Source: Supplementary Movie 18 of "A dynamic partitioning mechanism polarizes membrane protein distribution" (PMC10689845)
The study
The authors image signalling and lipid-anchored proteins on the plasma membrane of living cells, mainly Dictyostelium, and ask how such proteins are distributed between activated ("front") and resting ("back") membrane regions.

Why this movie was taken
It is part of a protein-tracking assay. Giant Dictyostelium cells made by electrofusion express KikGR-Gβ, the G-protein Gβγ subunit carrying a protein that changes from green to red under 405 nm light. The confocal microscope is focused on the bottom, substrate-attached surface, where waves of activation travel. A chosen area just ahead of an advancing activated zone, located from the green channel, was converted once with 405 nm light, then followed. Left panel, green: unconverted KikGR-Gβ. Right panel, magenta: photoconverted KikGR-Gβ. Frames are 7 s apart; the clock at top left appears to be mm:ss. The scale bar length is not labelled in the frame (10 µm in most figures of the paper). A title card reads "Example #1", so there may be more than one cell, and the clock may restart.

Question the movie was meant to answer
What happens to the converted Gβγ molecules over time, in amount and position, as activation waves travel across the membrane?

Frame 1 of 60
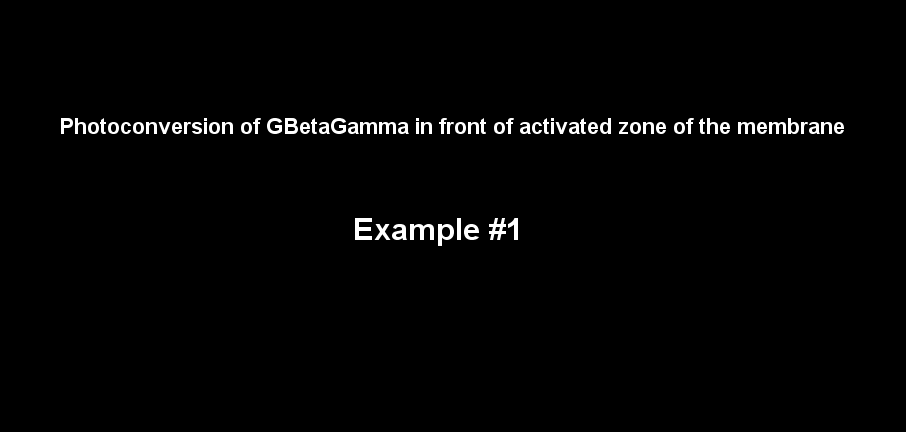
Giant Dictyostelium cells, made by fusing many single cells, spread a broad basal membrane over the substrate, and waves of activation sweep across it. From other work, Ras, PI3K and actin assembly switch on inside these waves, while PTEN and PI(4,5)P2 are depleted there and return in the resting membrane behind. The same excitable network drives protrusions in ordinary migrating cells. Gβγ, held on the inner leaflet largely by the prenyl lipid on Gγ, normally works with Gα to relay signals from chemoattractant receptors. Here KikGR-Gβ reports where it sits, and a single 405 nm pulse tags the molecules lying just ahead of an advancing activated zone.

The tag separates possible fates as the wave arrives. If Gβγ leaves activated membrane for the cytosol, converted signal should drop and reappear diffusely elsewhere. If it stays bound but moves less freely in one membrane state, converted molecules should persist and redistribute into resting regions. Free diffusion alone would simply blur the patch, and bleaching could mimic loss, so position matters as well as amount.

This frame is only the title card, naming conversion of Gβγ in front of an activated zone, so the cell's wave state and Gβγ distribution are still unknown.

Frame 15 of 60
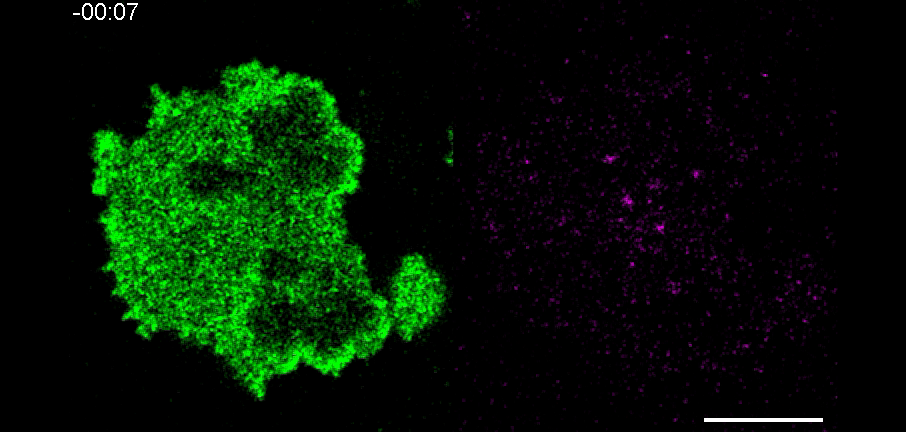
Seven seconds before the pulse, the giant cell already holds its Gβγ unevenly on the basal membrane. Unconverted KikGR-Gβ covers most of the surface but thins in broad patches, mainly two near the margin facing the small neighbouring cell, plus a smaller one in the interior. These are probably the activated zones, and the richer membrane around them the resting state. No Ras, PIP3 or actin marker confirms this here, and local lifting of the membrane off the glass could also dim it, so travel of the patches will be a useful test.

Gβγ still gives some signal inside the patches, and their edges are graded, so depletion is partial. A steady pattern like this cannot tell whether molecules detach into the cytosol or shift sideways along the membrane. The converted channel shows only scattered specks, probably background or a little stray conversion, giving a low baseline against which the tagged pool can be followed.

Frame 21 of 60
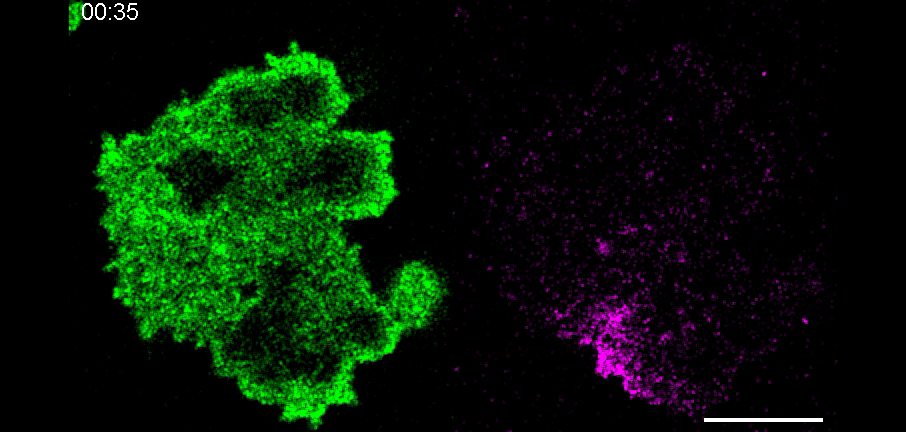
Converted Gβγ persists at the basal membrane as the depleted zone advances, and within 35 seconds it has rearranged rather than disappeared. The pulse tags a compact patch, which loosens by the next frame and then becomes an uneven band along the zone's flank and the nearby cell margin. Summed over the basal surface, the tagged signal does not fall, and membrane far from the patch gains almost none, so wholesale release to the cytosol is unlikely, although a small loss would be hard to see.

The zone is not sealed to tagged protein. At comparable distances from the patch it holds about a quarter to three-fifths of the tagged density of resting membrane, and untagged Gβγ there is likewise down to about a quarter. Free diffusion on uniform membrane would even out the density, so this favours molecules that enter activated membrane but accumulate less there.

The unconverted pool must be read carefully where it darkens at the pulse, because conversion itself removes that signal there. Elsewhere, depleted patches deepen, split and shift, the lower zone partly refills behind its leading flank, and the margin pushes outward beside two upper patches. This travel and protrusion strengthen the view that they are activated zones, though a Gβγ-rich rim still borders the advancing edges.

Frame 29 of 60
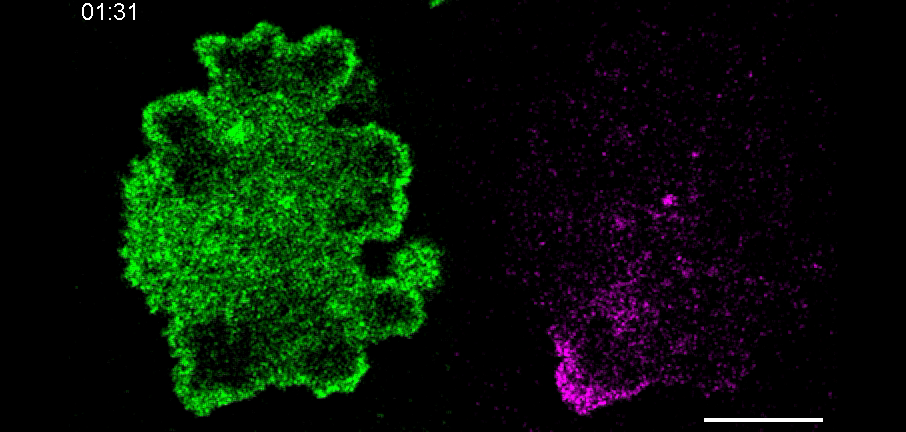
Tagged Gβγ is now being divided by the activated zone: one part is crowded ahead of it, while another appears in the recovered membrane behind. As the lower depleted zone presses toward the cell edge, the converted band narrows, and by 00:56 it is a bright marginal rim. By 01:31 this rim and a fainter, diffuse pool behind enclose a tag-poorer interior that matches the dark zone in the unconverted channel.

The interior still carries tagged protein, at a little under half the density around it, and tagged molecules make up at least as large a share of the Gβγ there as outside. Molecules therefore probably cross the zone as well as skirt it, and collect where the membrane holds Gβγ better. Rebinding from the cytosol could also feed the rear pool, but summed tagged signal does not fall and membrane far from the patch gains little, which argues against wholesale release. Extra membrane folded at the edge may brighten the rim.

Elsewhere, the interior refills with Gβγ as the zones reach the periphery. The left zone arrives as a new lobe bulges out at 01:31, the upper zone splits in two and the lower zone begins to, as expected if excitable activation travels outward, drives protrusion and leaves recovering membrane behind.

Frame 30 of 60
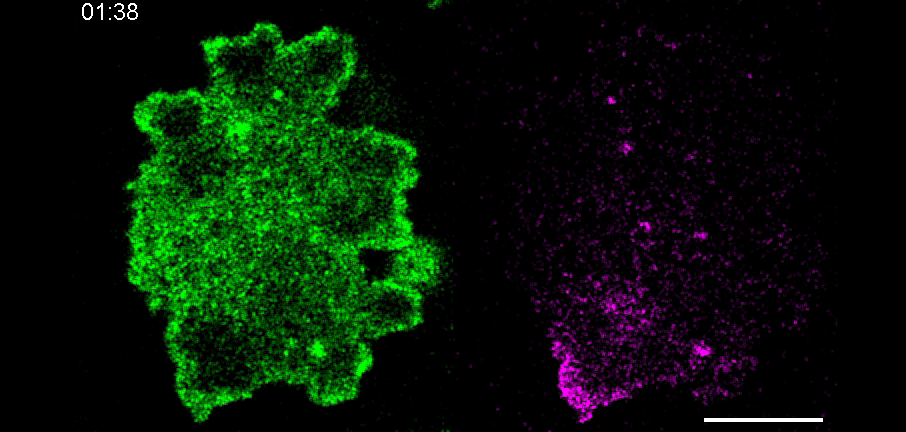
Tagged Gβγ holds its divided arrangement for another 7 seconds. The marginal rim stays crowded ahead of the lower depleted zone and follows the edge as it pushes out into a small point. The diffuse pool behind also persists, and the zone between them remains poor in both tagged and untagged protein. A rim that lasts while the membrane moves fits Gβγ that stays membrane-bound and is kept out of activated membrane, although exchange through the cytosol cannot be excluded.

A compact spot now appears in the neighbouring lower lobe at the same place in both channels, so it holds converted and unconverted Gβγ together. It is probably an internal vesicle drifting into the focal plane, not sorting by the wave.

Elsewhere the margin keeps remodelling: the upper left lobe reaches outward while the flank below it draws in slightly, and the gap beside the small neighbouring cell narrows. Local protrusion and retraction thus continue side by side.

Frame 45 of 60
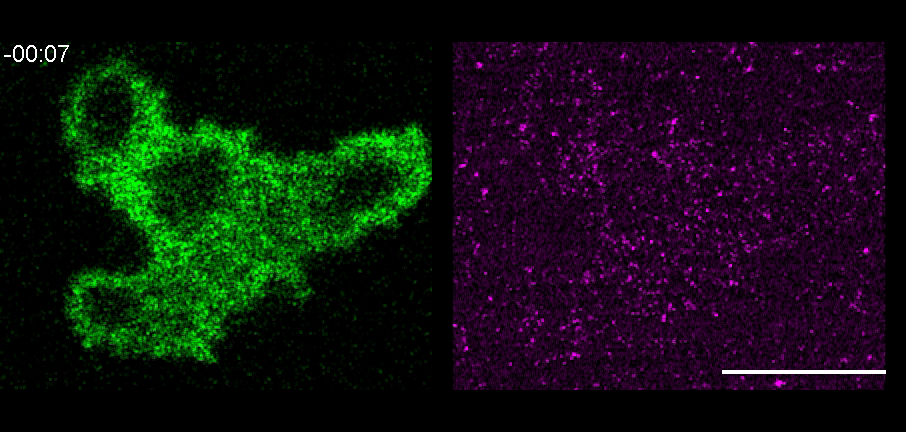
A second giant cell begins the test, 7 seconds before its own pulse, so its differences from the first cell are not changes over time. Here too, basal Gβγ is partitioned: unconverted KikGR-Gβ thins in four rounded zones, three filling the cell's outstretched lobes and one in the main body beside the neck of the upper lobe. Depletion at lobes fits activation driving protrusion, but with no movement yet and no front marker, it remains an inference.

Each lobe zone is bordered by a Gβγ-rich rim, as in the first cell. That rim may be resting-like membrane just outside the zone, though membrane curving up at the edge could add to it. Some Gβγ signal remains inside the zones, so exclusion is again partial.

The converted channel holds only noise and scattered specks, slightly denser over the cell body, probably weak background or stray conversion. With no tagged patch yet, the first cell's sorting can be tested independently here.

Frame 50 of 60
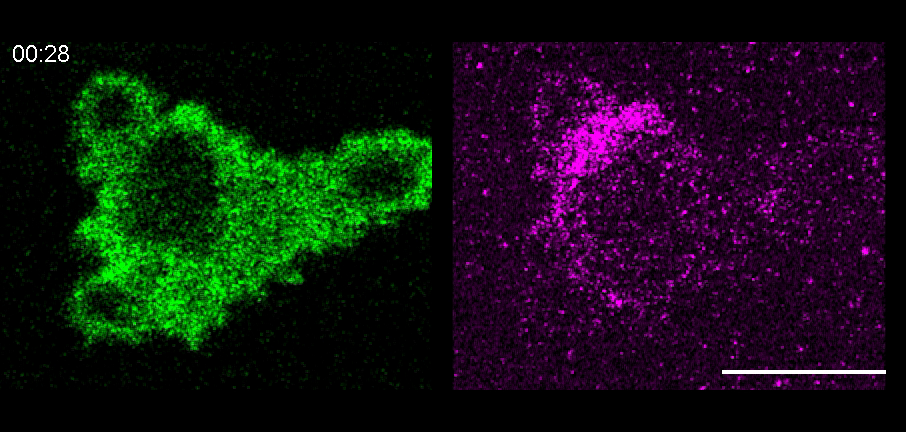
The second cell repeats the sorting: tagged Gβγ stays on the basal membrane and is denser around the central depleted zone than within it. The pulse marks a compact patch between that zone and the upper lobe. By 00:28 the patch is a crescent along the zone's outer border, with a fainter tail down the flank and sparse signal reaching the upper lobe and the zone's far side. Close to the patch, the zone holds only about a quarter of the tagged density found in resting membrane at the same distance. Untagged Gβγ is reduced there by the same factor. Tagged molecules have therefore entered the zone and taken up the same uneven distribution as the rest, which points to activated membrane accumulating Gβγ poorly rather than to a barrier or simply too little time to diffuse in.

Unconverted Gβγ, dimmed at the neck by conversion, brightens there only about as much as the rest of the cell does after the first 14 seconds, so this region gives no clear measure of exchange, also because the zone is spreading into it. The summed tagged signal does not fall.

Meanwhile the central zone enlarges, and the adjacent flank and upper margin bulge outward, consistent with activation driving protrusion. The upper and lower lobe zones shrink as Gβγ returns, suggesting recovery there.

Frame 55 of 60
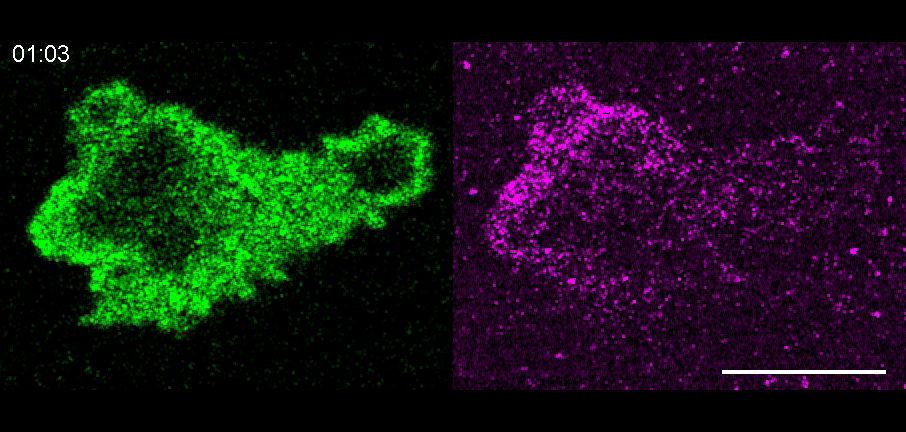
The central activated zone is now spreading toward the near flank, and tagged Gβγ is moving along its border and remains sparse within it. The zone broadens into that flank, which pushes out from about 00:42 and becomes a pointed lobe by 01:03. A faint haze first appears outside the flank, probably new membrane settling onto the glass, and a Gβγ-rich rim then advances with the edge. The tagged crescent lengthens into this rim, while the zone's interior remains tag-poor.

Tagged molecules also become denser in the upper lobe as its depleted zone shrinks, suggesting that recovering membrane retains Gβγ again. The lower lobe's zone has refilled with unconverted Gβγ by 00:42 but gains little tag, perhaps because it lies farther from the source.

This continuous, border-following spread favours lateral redistribution of membrane-bound Gβγ. The crescent fades mainly by dilution: its peak falls by about a fifth while the tagged signal summed over the basal surface stays within about 10% of its average. Unconverted Gβγ brightens across the cell meanwhile, so a small loss of tag could be masked, and membrane curving up at the edge may enhance the rim.

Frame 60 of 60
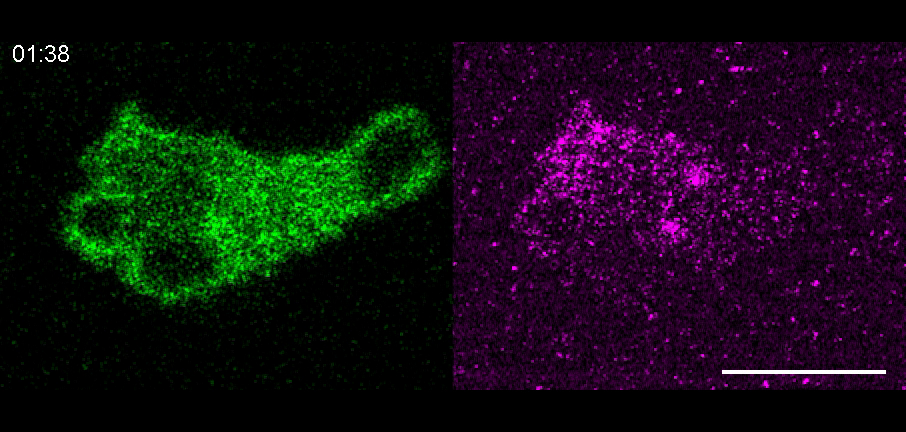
The central activated zone breaks up as it travels outward, and tagged Gβγ moves into the membrane recovering behind it. From 01:10 the zone resolves into two smaller ones, in the near lobe and along the lower margin, while unconverted Gβγ partly refills the centre. Tagged Gβγ fills in the same area, replacing its crescent with a broad pool that includes the recovered upper lobe, yet it remains sparse in both new zones. Across the distances that reach the near-lobe zone, depleted membrane holds about a fifth of the tagged density of resting membrane, close to the deficit of untagged Gβγ. As in the first cell, membrane state, rather than distance alone, appears to decide where tagged molecules accumulate. This favours lateral sorting, although some cytosolic exchange remains possible.

The cell also pulls in as it recovers. The lower lobe, which had refilled with Gβγ, withdraws almost completely, the upper lobe narrows and shortens, and the basal footprint shrinks by about a fifth. Unconverted and tagged signals both dim, the unconverted more, after both had risen up to 00:56. Loss of basal contact or a shift in focus therefore explains this better than steady bleaching, and it is not a selective loss of tag.

A compact tagged spot appears at the pool's inner edge by 01:24 and a second by 01:31; they may be internal vesicles or membrane folds. The far lobe keeps its zone and extends slightly, but the near lobe draws inward despite containing one, so activation and edge advance are not tightly locked here.

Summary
Excitable activation waves divide the basal membrane of these giant cells into Gβγ-poor zones, probably activated, and Gβγ-rich resting membrane. Depletion is partial, with zones holding roughly a quarter to two-fifths of the surrounding Gβγ, and the zones move, split and refill, often beside advancing edges.

In the first cell, tagged Gβγ stayed on the membrane as the lower zone advanced. By 00:35 it formed a band along the zone's flank. By 00:56 it crowded into a marginal rim, and by 01:31 to 01:38 it was divided between this rim ahead and a diffuse pool behind, with a tag-poorer zone between.

In the second cell, whose clock restarts, the tagged patch became a crescent bordering the central zone by 00:28 and lengthened along the protruding flank by 01:03. From 01:10 the zone broke into two and its centre recovered, while the lower and upper lobes withdrew and the basal footprint shrank by about a fifth. By 01:38 tagged Gβγ filled the recovered area and what remained of the upper lobe but stayed sparse in both new zones.

Tagged molecules were not shut out of the zones. In the second cell they were thinned there by about the same factor as untagged Gβγ at the same distance from the source. Membrane state thus appears to set how much Gβγ accumulates, probably through differences in its mobility or retention.

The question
Converted Gβγ remains visible on the basal membrane for at least 98 seconds and redistributes around and through activated zones, accumulating in resting or recovering membrane. Frames 21 to 30 show this in the first cell, and frames 50 to 60 repeat it in the second.

For amount, the summed tagged signal does not fall in the first cell; it rises, partly because the brightest early pixels are clipped and the basal contact grows. In the second cell it rises and then dims, as the unconverted signal does, so this is not a selective loss of tag. In the first cell, membrane far from the patch gains almost no tag. Wholesale release to the cytosol is therefore unlikely, although limited exchange through the cytosol is not excluded, because a dilute cytosolic pool would be hard to see at the basal surface.

Activated zones are inferred here from Gβγ depletion, since no front marker is shown. The study's companion recordings support this: Gβγ is thinned in PIP3-rich zones, while the receptor cAR1 stays nearly even across them, so lifting of the membrane is unlikely to explain the depletion.

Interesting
First, a Gβγ-rich rim persists outside zones that reach the cell edge, and tagged molecules crowd there (frames 30 and 50). It could be resting-like membrane trapped ahead of the wave, or membrane curving upward; the evenly spread receptor cAR1 also looks brighter at cell borders, so curvature probably contributes. I am confident of the rim but not its cause. A uniform membrane dye and a PIP3 sensor, imaged in three dimensions, would separate these.

Second, the second cell's near lobe draws inward by 01:38 although it holds a depleted zone, while lobes that have refilled with Gβγ withdraw. Activation may need actin assembly or adhesion to push the edge, and contraction of recovering membrane may pull on it. Confidence is moderate, because the zone's identity is inferred. Imaging a Ras sensor, F-actin, myosin and adhesion together would test it.

Third, compact spots appear, one matching in both channels (frame 30) and two in the tagged pool (frame 60); a mobile tagged spot is also present in the first cell from about 00:42. They could be endocytic vesicles carrying Gβγ, or membrane folds. Confidence is low. Co-imaging an endosome marker and z-stacks, with and without endocytosis inhibition, would distinguish them.

